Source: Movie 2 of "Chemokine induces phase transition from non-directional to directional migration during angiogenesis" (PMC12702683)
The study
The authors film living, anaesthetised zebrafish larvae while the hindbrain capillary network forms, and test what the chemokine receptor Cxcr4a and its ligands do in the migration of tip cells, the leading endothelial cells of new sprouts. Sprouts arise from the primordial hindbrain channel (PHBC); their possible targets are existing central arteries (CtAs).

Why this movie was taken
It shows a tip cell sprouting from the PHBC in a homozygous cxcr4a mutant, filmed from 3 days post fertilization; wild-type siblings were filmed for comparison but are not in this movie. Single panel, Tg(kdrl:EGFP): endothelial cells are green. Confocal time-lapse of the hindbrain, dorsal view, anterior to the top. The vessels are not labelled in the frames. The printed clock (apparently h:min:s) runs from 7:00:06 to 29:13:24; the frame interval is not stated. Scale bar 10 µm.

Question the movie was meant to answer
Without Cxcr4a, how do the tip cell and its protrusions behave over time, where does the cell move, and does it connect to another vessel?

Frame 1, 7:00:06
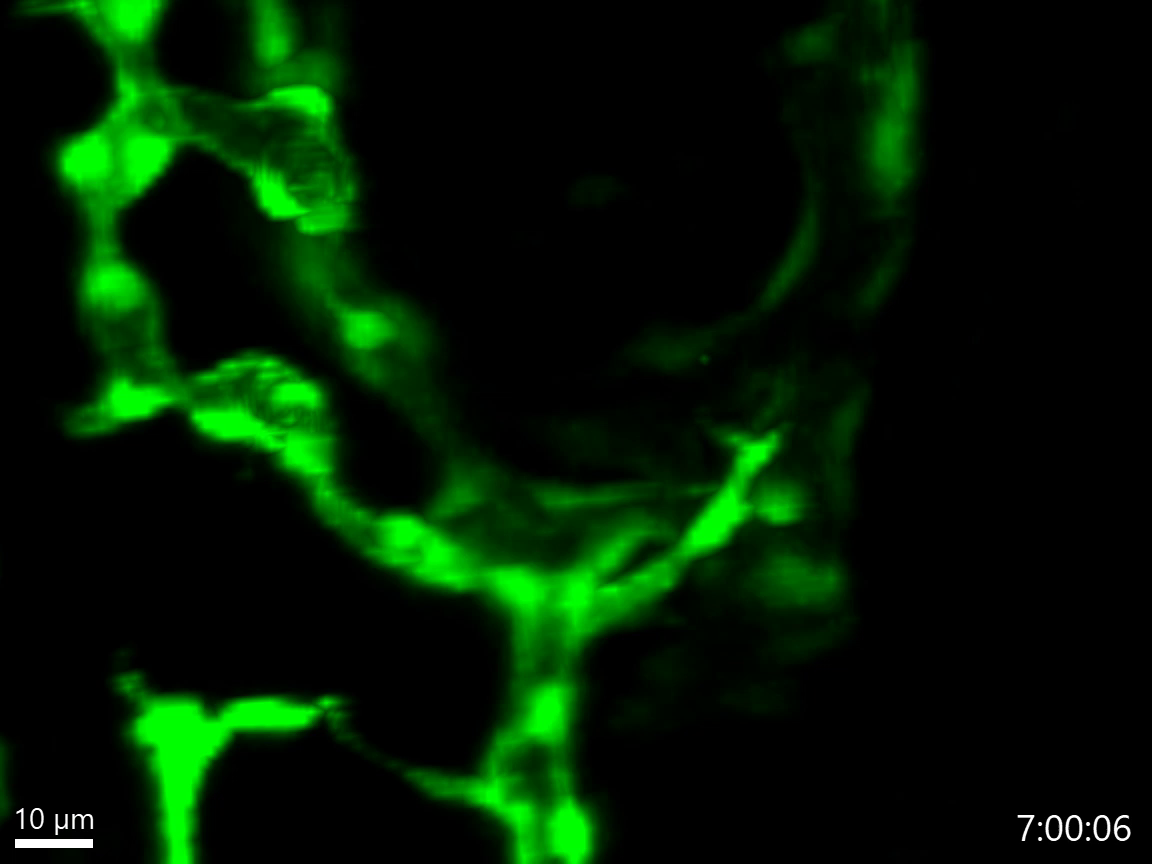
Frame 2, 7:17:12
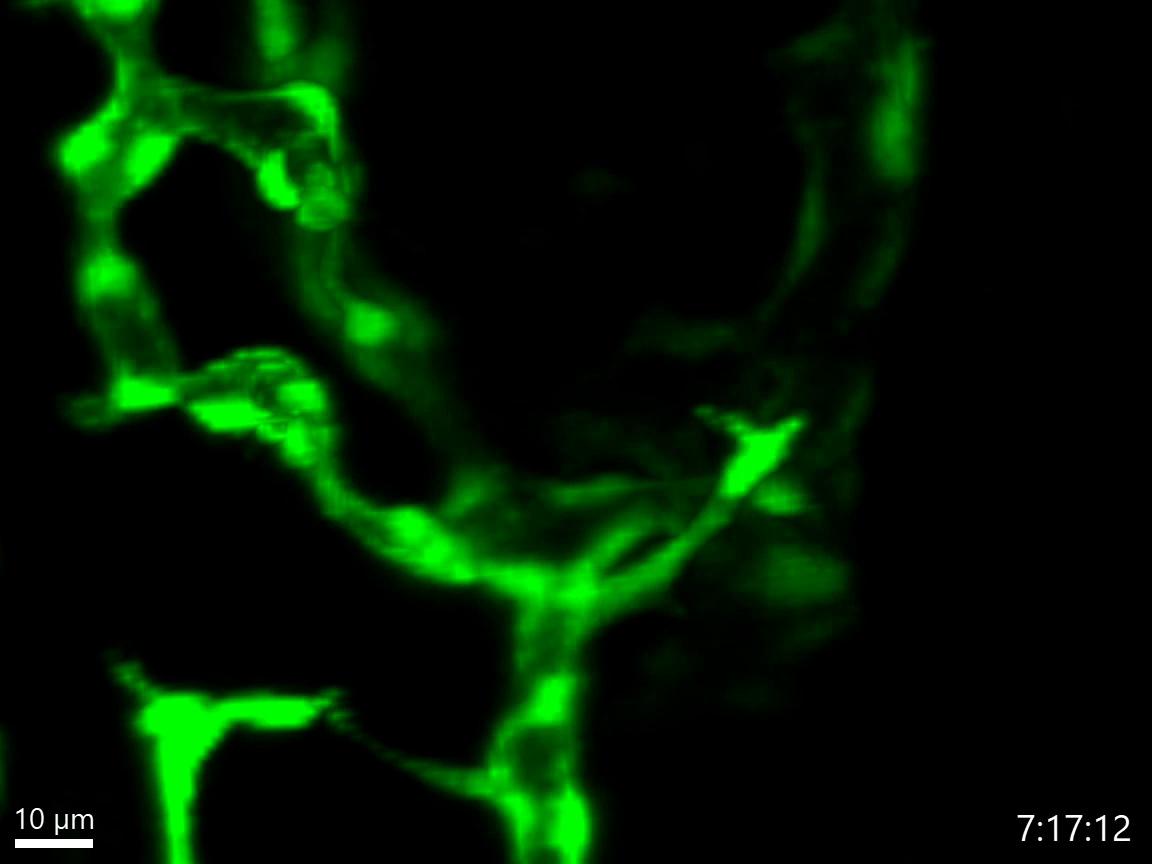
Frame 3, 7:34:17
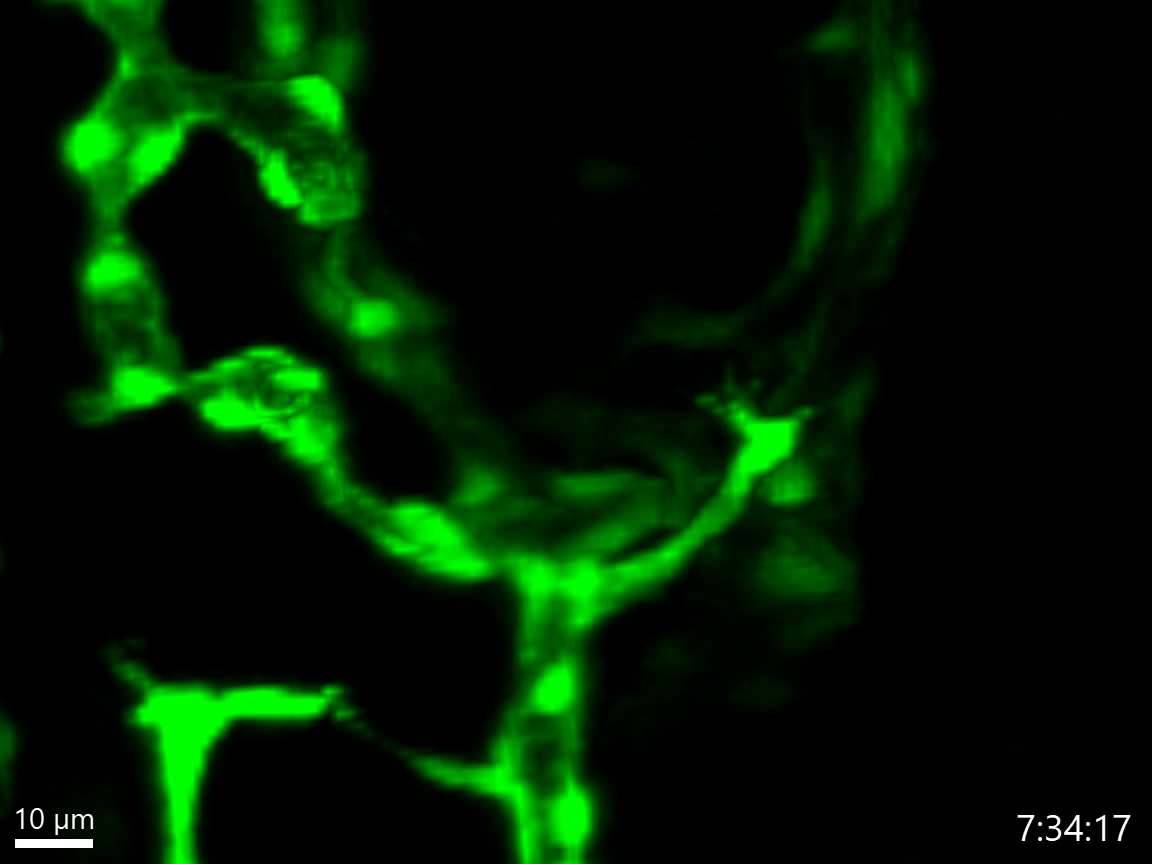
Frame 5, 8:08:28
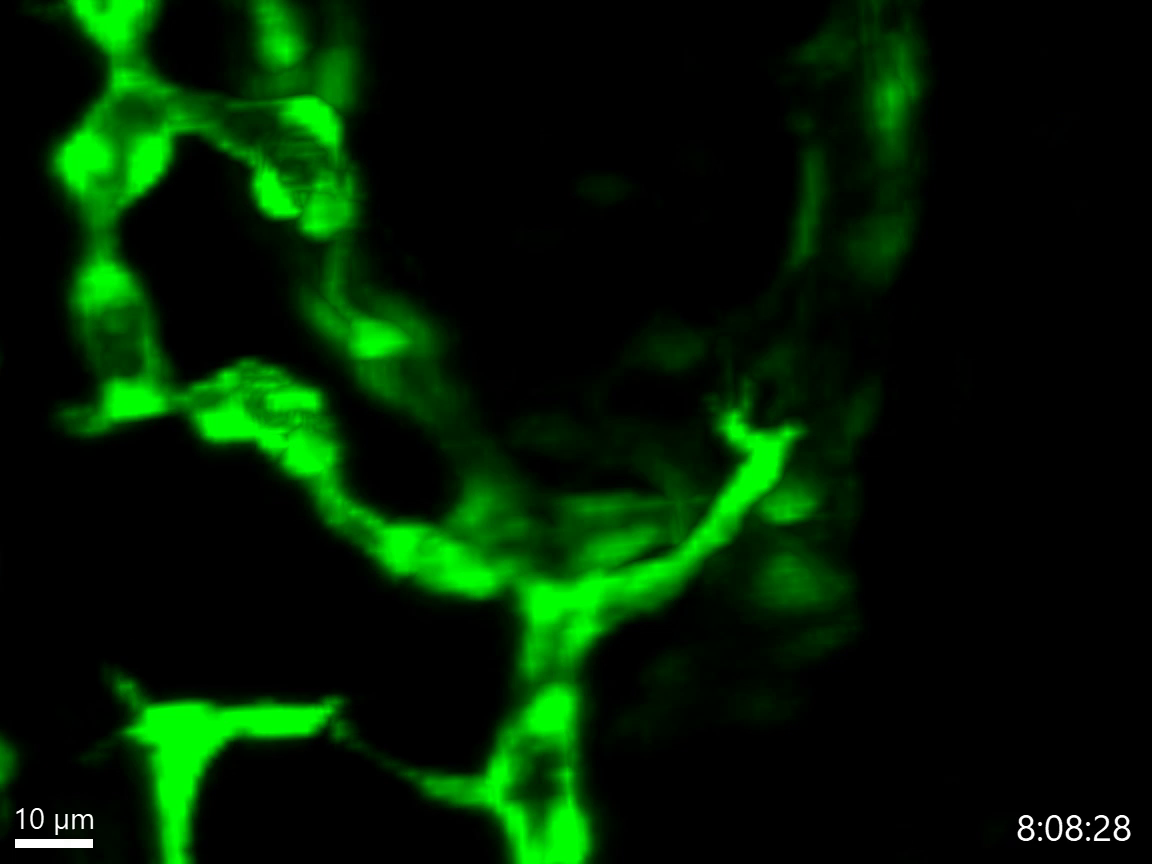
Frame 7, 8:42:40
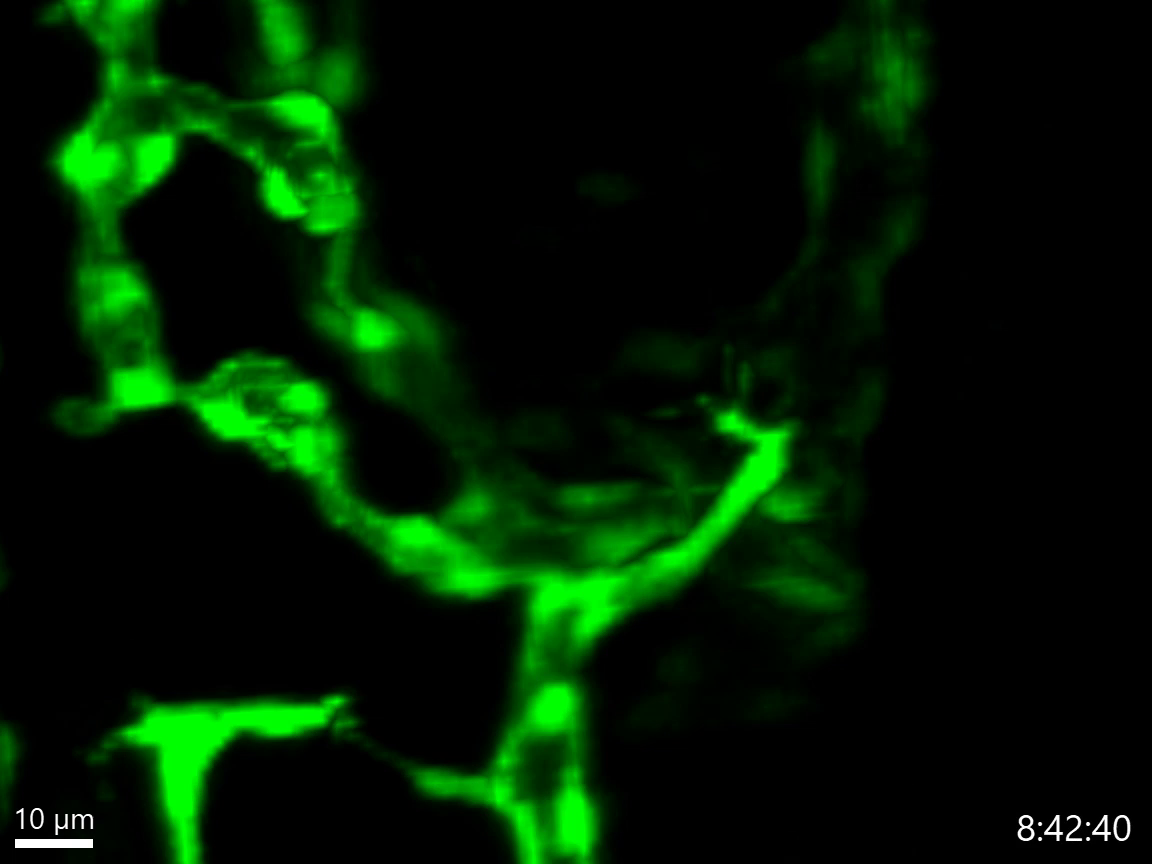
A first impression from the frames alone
A thread-guided connection appears to form in a cxcr4a mutant. Frames: a faint thread spans the gap from the first frame. The arm tip stays almost still for hours, then advances and swells at about 11:16-11:50; the thread becomes a lasting bridge and no lumen is seen. The kymograph shows faint signal, then a continuous bright band after the arm arrives. Inference: Cxcr4a may be dispensable once a physical thread links two vessels, and needed mainly for finding distant targets. The followed sprout in the same larva ends blind, which makes the contrast useful. The thread predates filming, so its origin is unknown and it could be a remnant of an older vessel being refilled.

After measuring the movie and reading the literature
Mutant sprouts join along a pre-existing thread
In one pair of vessel sprouts in a fish lacking the guidance receptor Cxcr4a, a hair-thin thread already present at the start of filming was slowly replaced by a thick strand, which resembles the sprout-to-sprout joining the authors already report in these mutants.

This is one event in one mutant larva, and the tests that would settle its cause cannot be run here: no junction marker, depth data, tracer or earlier frames exist.

What is seen is clear. A T-shaped sprout faces a short stub on a neighbouring vessel, and a hair-thin thread already joins them when filming starts. The thread is brighter than matched paths through the empty space beside it at 15 of 15 unique time points. Over about 6.5 hours the gap closes, and a thick strand replaces the thread and stays to the end. The sprout the authors followed ends blind.

The first reader's timing is wrong. The arm does not wait and then jump: the gap shrinks steadily, from about 15 to 4.6 um. Measured against stem and vessel, which move slightly apart, the arm tip advances 4.6 um; the stub advances about 2 um, within its scatter. An earlier measure with a fixed right-hand end had the stub shrinking, so its role is uncertain. The kymograph's bright band at 11:50 is the arm tip crossing the sampled line; inside the thread, filling comes at about 14:07. Absence of a lumen cannot be claimed.

The simplest reading is ordinary fusion of two nearby sprouts. The source paper reports this for cxcr4a mutants: Fig. 5A-C shows and counts such fusions in 8 larvae, including a CtA pair that begins with thin facing tips. Figures 1 to 5 were all viewed; none shows this bridge. Thin contact also occurs in 2 of 3 wild-type movies, with later thickening in one, judged by eye and onto vessels, not sprouts; the automatic measure of Movie 4 did not confirm steady thickening. Filopodial contact before fusion is established in zebrafish trunk vessels and brain capillaries, and threads that later canalize were proposed long ago.

What is untested is whether the thread guides the arm or removes the need for Cxcr4a. One threaded pair joined and one distant sprout did not, but they differ in distance, origin and target. A vessel remnant, or overlap without contact, is less likely but not excluded.

I judge this a new example of a known kind. What is left as new is a closing rate and the thread's persistence. A fair next step is to score many mutant sprouts, with and without threads at matched distance, with a junction reporter from an earlier stage.

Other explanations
1. Remnant of an older vessel being refilled: about 15%. For: the thread predates filming; larval brain vessels are pruned (abstracts only). Against: active protrusions at the T and steady tip advance. Decisive test (earlier frames or a tracer) cannot be run.

2. Overlap in projection without contact: about 8%. For: no depth information. Against: the link persists more than 20 h and both ends stay joined as the tissue moves. Decisive test (z-stack, junction marker) cannot be run.

3. Thread actively guides the arm and replaces the need for Cxcr4a: about 10%, can coexist with the best explanation. For: the arm advances along the thread's line. Against: n = 1, no thread-free sprout at matched distance, and growth toward a neighbour looks the same. Decisive test (many sprouts, or cutting the thread) cannot be run.

4. Drift, gain or frame repeats: under 2% for the bridge itself; controls in checks. The kymograph position does explain the wrong 11:50 timing.

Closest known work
PMC12702683 (source, opened) is nearest: same mutant, age and region, with counted sprout-to-sprout fusions. Left as new: only this pair's time course, i.e. a thread present for about 6.5 h or more and a gap closing at about 1.5 um/h.

PMC6173884 (opened, passages): thin cables 'connecting a vessel sprout with its facing vessel or two apposed vessel sprouts'; quotes Bär that filopodia may establish 'intervascular bridges which later become canalized'. Differs: fixed human fetal tissue, pericyte cables.

PMC6557217 (opened, passages): interconnected endothelial filopodia precede anastomosis of CNS capillaries. Differs: fixed tissue, no Cxcr4.

PMC8380458 (opened, passages): neighbouring zebrafish sprouts contact by tip cell filopodia, then form a junctional ring and luminal pocket. Differs: trunk, Rasip1.

PMC7387577 (opened, passages; review): filopodia essential for tip cell anastomosis.

PMC6045577 (opened, passages): live sprout fusion and pruning in mouse cornea; no thread-first event seen in the passages.

PMC3419171, PMC6031709 (abstract openings only): brain vessel pruning in zebrafish, for the remnant rival.

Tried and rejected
Two scripts failed. First path measure let its end points wander, so a check replaced it. The stub and total-path lengths from a check use a fixed right-hand column and gave stub -3.2 and path -5.6 um; replaced by landmark distances, which give stub +2.1 um, within scatter. My first draft said the stub stayed unchanged; that is withdrawn. Automatic measure on Movie 1 locked on to wrong structures. Movie 4 path minimum was not monotonic and its weakest point moved up the sprout, so it is not counted as support. Lumen profiles inconclusive. Searches for reuse of regressed vessels gave no matching live case.

